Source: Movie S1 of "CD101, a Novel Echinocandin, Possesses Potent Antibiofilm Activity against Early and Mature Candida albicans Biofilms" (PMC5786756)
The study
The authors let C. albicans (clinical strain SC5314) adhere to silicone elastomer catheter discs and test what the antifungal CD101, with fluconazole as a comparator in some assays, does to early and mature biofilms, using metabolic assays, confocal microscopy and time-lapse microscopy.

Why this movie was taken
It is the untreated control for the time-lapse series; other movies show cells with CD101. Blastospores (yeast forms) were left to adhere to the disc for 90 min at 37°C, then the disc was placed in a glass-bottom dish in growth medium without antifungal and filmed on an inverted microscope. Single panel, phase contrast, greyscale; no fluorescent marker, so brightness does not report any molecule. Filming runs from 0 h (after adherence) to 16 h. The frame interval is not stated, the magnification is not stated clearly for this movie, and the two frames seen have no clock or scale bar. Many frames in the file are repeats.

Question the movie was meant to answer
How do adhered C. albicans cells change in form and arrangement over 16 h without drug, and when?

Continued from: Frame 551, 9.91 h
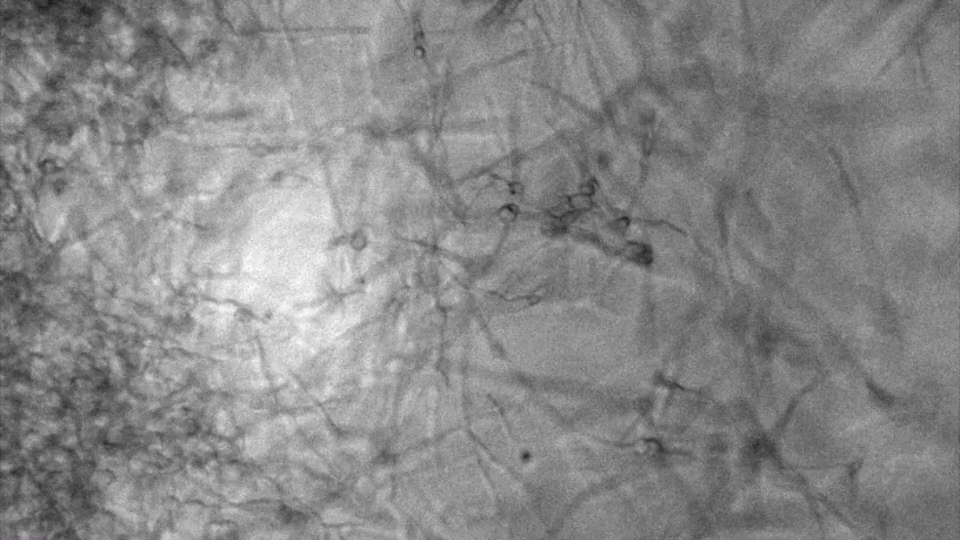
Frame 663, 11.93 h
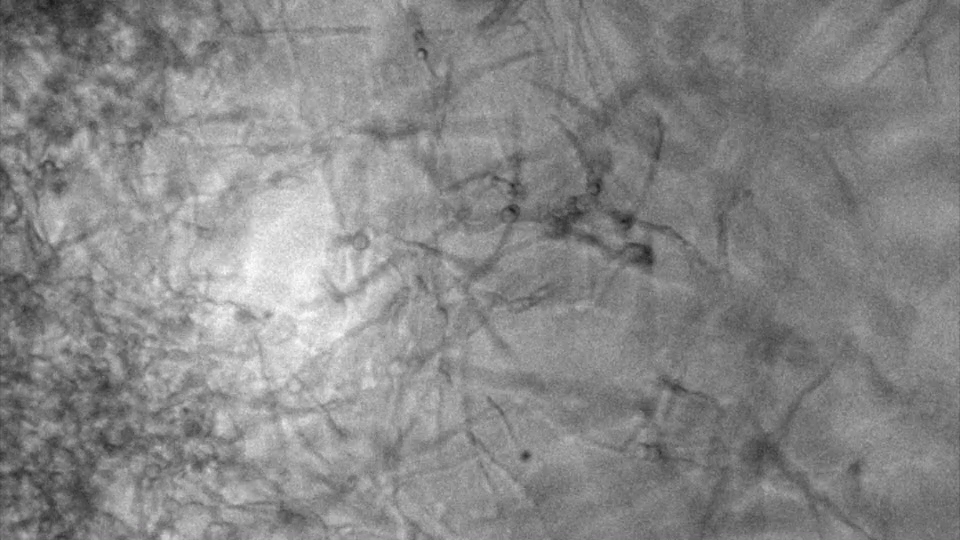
The biofilm still holds its basal scaffold, and no net growth can be measured in this layer. The old filament's cluster and the round outline beside the gap stay almost in place for another two hours, and the tube tip beside the upper dense patch does not advance, so both anchorage and local arrest last. Near 10 h and again near 11.5 h, the whole layer changes and then returns within minutes, so these are focus excursions rather than rearrangement.

Two tubes rising from the cluster become distinct mainly after about 11 h. They could be growing tips or older hyphae tilting into focus; blurred strands were already there, so I favour tilt or focus. The hypha running outward from the old filament's end also becomes traceable farther, toward an upright neighbour, but a faint continuation was visible before, so its apparent gain is not firm evidence of elongation.

Farther out, a thick, dark hyphal segment fades gradually and is barely visible by 11.6 h, while the hypha from the nearby crossing point sharpens and keeps its slant. Opposite changes in neighbours suggest that a few individual filaments still tilt in depth, though focus drift contributes. Fading alone does not indicate lysis.

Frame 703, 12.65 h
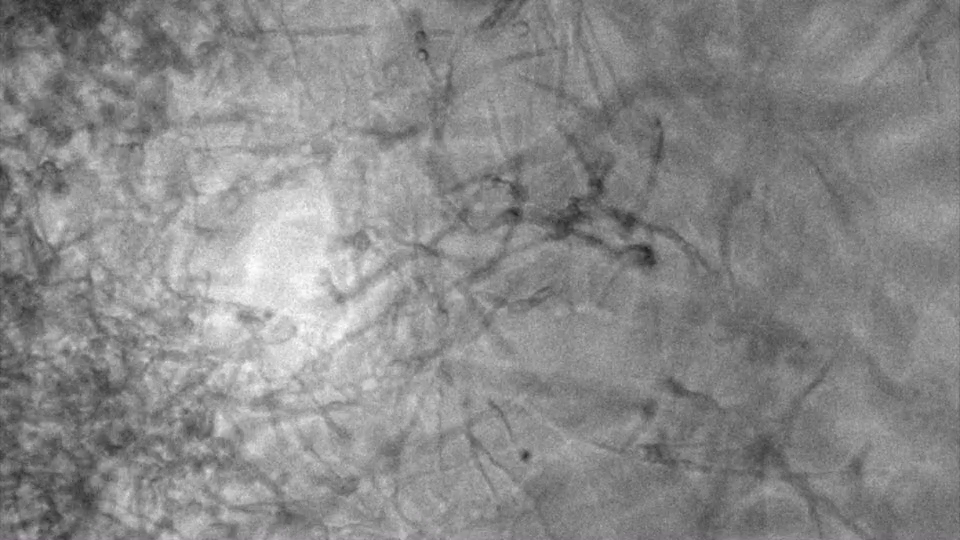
The biofilm's basal scaffold stays anchored, and no measurable growth or new branching shows in these 43 min. Most cells and hyphae keep their positions until about 12.4 h. By 12.5 h the appearance changes across the whole layer at once, too abruptly and widely for tip growth, so this is mainly a focus step like the one near 4.47 h.

That step reveals more of the colony's depth. The round outline beside the gap loses its crisp rim but stays in place, so it has probably neither lysed nor changed form. The hyphae below it and toward the old filament's cluster become easier to follow, showing filaments passing between anchored bodies at slightly different levels. An oval outline at the gap's lower edge also clears. It lies several yeast lengths from the granular oval that blurred near 6.5 h, so it is a different body and says nothing about that one's fate; it was also faintly visible during the brief focus excursions near 10 and 11.5 h, so it is probably an existing cell or hyphal end at this depth.

Tips may still be adding wall outside this plane, so the stillness shows arrest only in the layer we can see.

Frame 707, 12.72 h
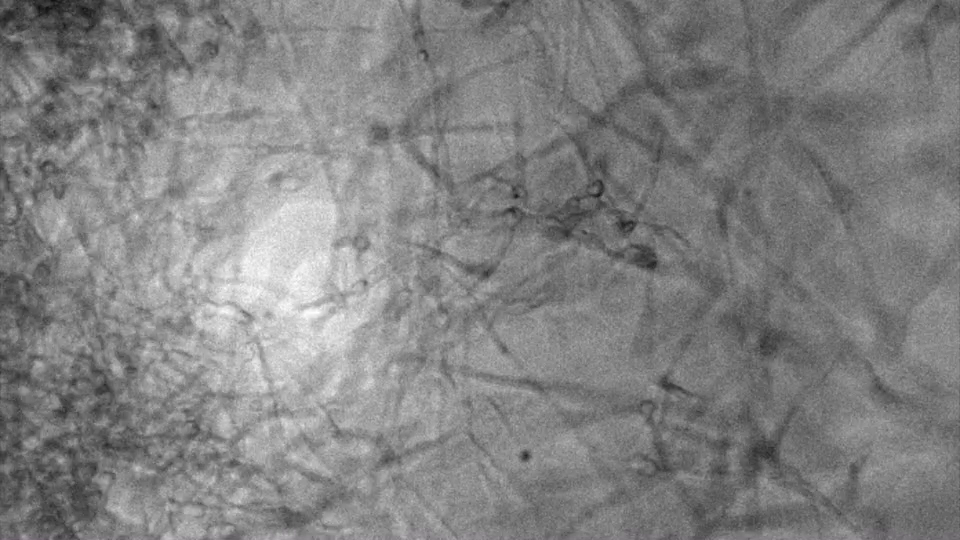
The biofilm has not remade itself between these consecutive exposures, about 9 min apart; even at the early pace a hypha would add less than half a yeast length. The change comes abruptly after 12.67 h, across the whole layer, so this is another focus step, showing filaments that already existed. Long hyphae now cross the sparse side, where the last plane showed mostly haze, and several meet at a dark node above the old filament's cluster. The colony has therefore spanned much of its apparently open ground at other levels, though which crossings are true junctions is unclear.

The cluster stays in place and resolves into rounded cells with clear edges among tubes, suggesting that yeast-form cells persist within the anchored base. The round outline beside the gap regains its rim, confirming that its earlier blur was neither lysis nor new growth. The oval outline at the gap's lower edge disappears again, while a curved tube sharpens nearby, so neither is good evidence of death or growth.

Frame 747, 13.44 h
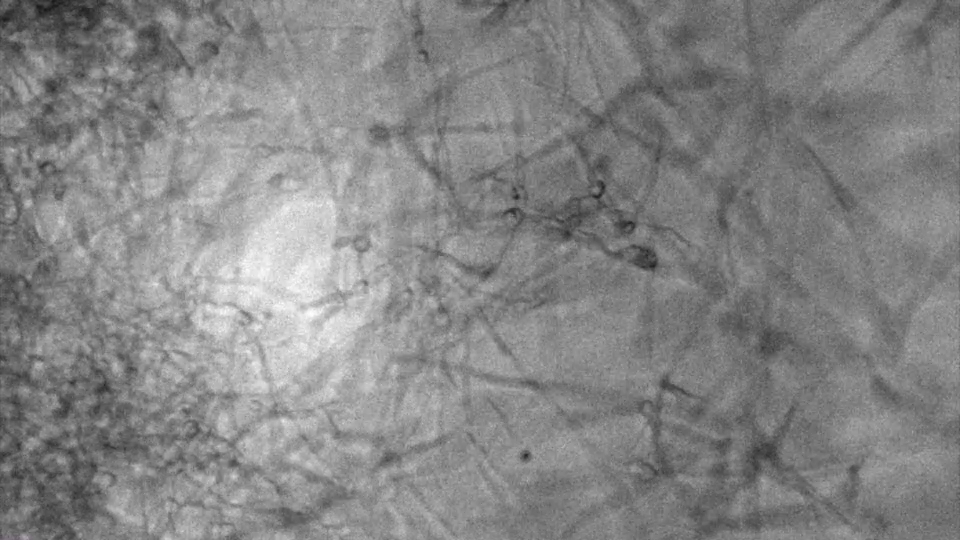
The biofilm keeps its anchored architecture through these 43 min, with no measurable net elongation. The old filament's cluster, the round cell beside the gap, the curved tube at the gap's lower edge and the long hyphae across the sparse side all hold their positions. The whole layer blurs near 12.95 h and largely recovers by about 13.2 h, too reversibly for growth or collapse, so this is a focus excursion.

The recovered plane is probably slightly different. The cluster's rounded cells and thin linking tubes stand out better, while the broad tube hanging below the old filament's end nearly fades away, more likely from defocus than loss.

A small ring-like outline appears at the dense patch's edge by about 13.1 h and persists, and rounded outlines clear between the gap and the cluster. They could be lateral yeast, which mature C. albicans hyphae bud off in other work, but older yeast cells coming into focus or hyphae seen end-on are as likely.

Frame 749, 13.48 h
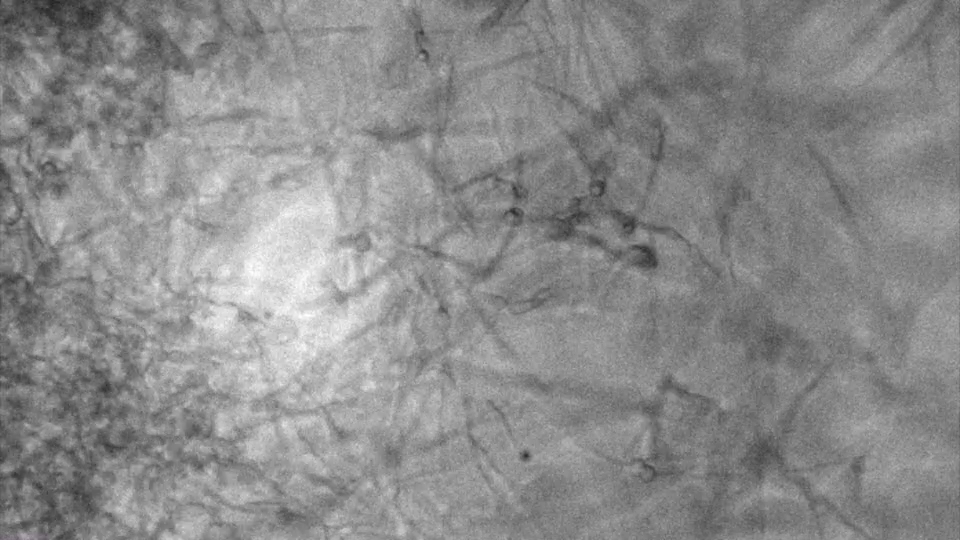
The biofilm probably grew almost nothing between these consecutive exposures, about 9 min apart, in which even an early hypha would have added less than half a yeast length. Cells and filaments across the whole layer change sharpness at once by 13.46 h, so this is another focus step and shows the depth of the anchored network. The old filament's cluster and the round outline beside the gap stay in place, though that outline blurs. A tube leaving the cluster becomes traceable about two yeast lengths farther, several times too fast for tip growth, so it was already there.

A ring-like outline at the lower dense patch's edge dissolves into a blur, and rounded outlines between the gap and the cluster give way to slanting tubes. Such brief visibility weakens the case for new lateral yeast and favours existing cells or hyphae at other levels. The dark node above the cluster now looks like a broad strand, so whether filaments truly meet there stays open.

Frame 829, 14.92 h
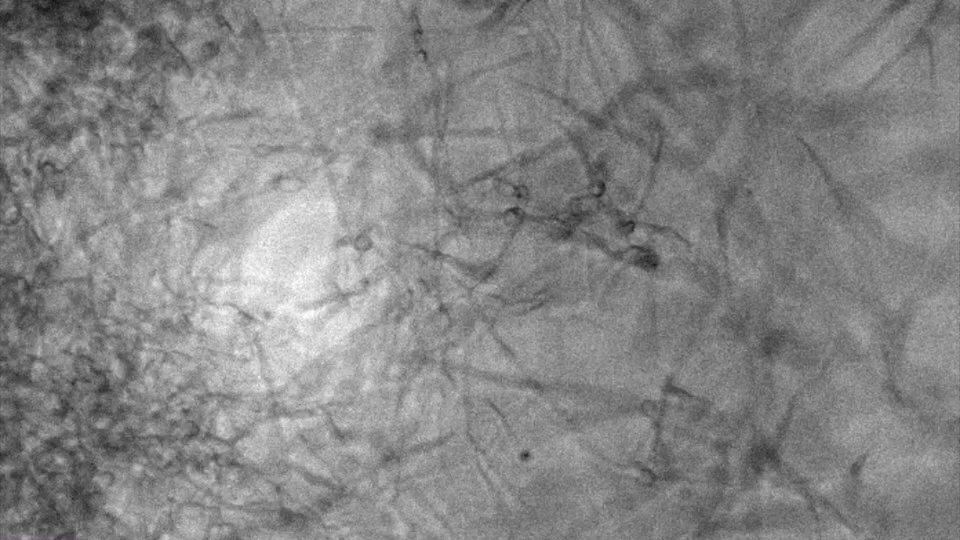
The biofilm's anchored network is stable over these 86 min, with no clear tip advance, new branch or budding in the layer we can see. The focus alternates between two levels, near 13.7, 14.2 and again before 14.7 h, and the same cells and hyphae return each time. Comparing matching levels about 1.2 h apart, the old filament's cluster, the round outline beside the gap and the slanting tube below it keep nearly the same places and lengths. At the early pace a free tip would have gained about three yeast lengths, so these hyphae have stopped or nearly so, extending the arrest seen in the tube beside the upper dense patch since about 7 h. Nutrient or oxygen shortage in the crowded base could explain it, but neither is reported here. Any active tips probably lie above this plane or beyond the field.

The tube leaving the cluster shortens and lengthens reversibly with focus, so it is neither retracting nor growing. The dark node above the cluster also returns, so its change to a strand did not rule out a meeting point; a crossing or a filament seen end-on remains possible.

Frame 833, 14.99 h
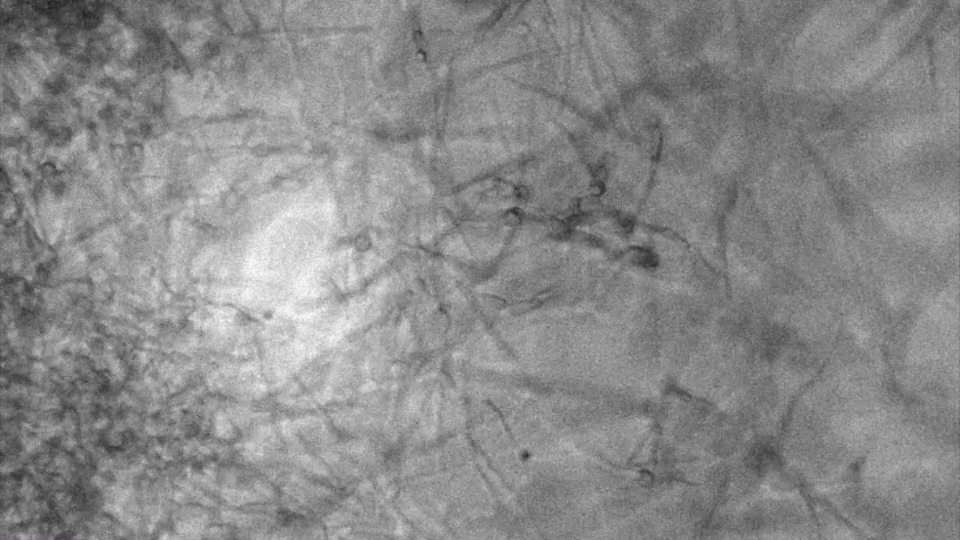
The biofilm's filaments probably grew very little between these consecutive exposures, about 9 min apart, in which even early hyphae would have added less than half a yeast length. By 14.97 h cells and hyphae across the whole layer change sharpness together, so this is another step between focal levels, and the colony's structure is still in place.

The step does separate stacked filaments beside the gap. The short tube below the round outline fades, while a different one, slightly offset and running toward the old filament's cluster, becomes clear. At least two hyphae probably pass there at different depths, so the "slanting tube" I have been following may not always be the same filament. The round outline stays put, and the cluster's cells keep their places although their rims soften.

The tube leaving the cluster is again traceable farther out, repeating its earlier focus-linked change rather than extending. The dense patch loses fine outlines through defocus, so it gives no evidence of lysis or new crowding.

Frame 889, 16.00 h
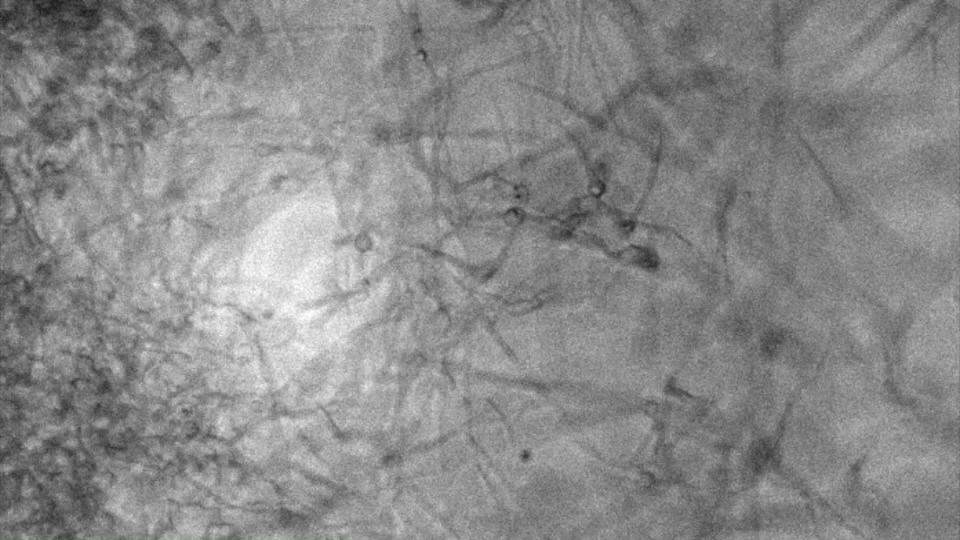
The biofilm ends the 16 h with its anchored scaffold in place and no measurable tip advance or new branching in this layer. The old filament's cluster keeps its arrangement, and the round outline beside the gap stays put and unchanged. Near 15.5 h and again at 16 h, the short tube below it returns as the offset hypha fades, supporting two filaments at different depths. The curved hypha clearer above the cluster at 16 h is therefore probably an existing one in focus.

At the dense patch's edge, a ring-like outline and a thin oblique tube weaken from about 15.5 h; tilt or defocus is likelier than lysis.

Without drug, the yeast filamented within the first hour, meshed over roughly 2–4 h, rearranged most around 4–5 h, and then came to rest: tip growth in view slowed from about 4.5 h and stopped by about 7 h. The early, sustained tip growth fits uninhibited wall synthesis. The later stillness shows arrest only in the visible layer; growth above it remains possible.

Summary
*Candida albicans* builds this biofilm by switching attached yeast to tip-growing hyphae, which entangle and then come to rest as an anchored scaffold. In other work, Ras1-cAMP-PKA and Efg1 drive the switch, G1 cyclins with Cdk1 sustain polarity (Hgc1 is dispensable for hyphae in biofilms under strong induction, PMC10128054), and Fks1 makes the β-1,3-glucan for new wall. None of these is labelled here. At 0 h the layer was mainly yeast and budding pairs, unevenly clustered, with a few short outgrowths and one long filament. By 0.3–0.6 h many cells carried germ tubes, although not in synchrony. From about 0.6 to 3.4 h hyphae gained a steady two to three yeast lengths per hour and formed a mesh, while some cells still budded. From 2.2 h cells and segments also shifted, probably pushed by growing neighbours, most strongly around 4–5 h. By 4.5 h filaments occupied several depths. An in-focus tube then slowed to about one yeast length per hour at 4.5–5.8 h and stopped by about 7 h, as movement across the layer also faded; by about 9 h nearly everything in view was still. Later abrupt changes were mainly focus steps.

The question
Without drug, the adhered cells changed from scattered yeast to a hyphal network and then to a layered, entangled biofilm. The movie answers this well for the early course: yeast at 0 h, germ tubes by 0.32–0.61 h, a network at 1.84–2.77 h, layering by 4.47 h. The visible layer settles between about 5 and 7 h: its pattern one hour apart correlates at about 0.35 at 2–4 h, 0.8 at 5–7 h and 0.9 after 8 h. A single, shifting focal plane cannot give thickness, biomass or growth above it. The authors describe matrix engulfing the cells from about 6 h; nothing here reports matrix, and haze alone could be defocused hyphae. Hyphae and pseudohyphae are not firmly separated. In the companion movie with CD101 from 0 h, cells stay short and form no mesh, which fits a need for glucan synthesis but is not tested within this control.

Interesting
Tip growth and jostling faded together, between about 5 and 7 h, in the layer we see. Loss of growth force, entanglement or matrix could hold the mesh, and nutrient or oxygen shortage could slow the tips. I am confident of the arrest in view, though only one tip could be followed through it, and unsure of the cause. Timed z-stacks with pulse-labelled new wall, with and without fresh medium or added oxygen, would separate arrest from growth moving upward.

Some oval cells were late rather than idle. The bright pair budded a third cell by about 0.8–1.5 h, and tubes left both ends of its chain by about 3 h. The ring beside the gap looked yeast-like after 6 h, but had earlier appeared joined to a curved tube. I am fairly sure of the pair, less of the ring. Lineage tracking with an *HWP1* reporter would show whether late cells pass through a yeast or pseudohyphal cycle first.

Segments moved in jumps, such as the chain at the patch edge near 4.1–5.2 h. Growth may load weak adhesions until they slip; that movement fades when growth does supports this, but flow remains possible. Flow-free imaging with beads, and adhesin mutants (*als1 als3*, *hwp1*), would test it.

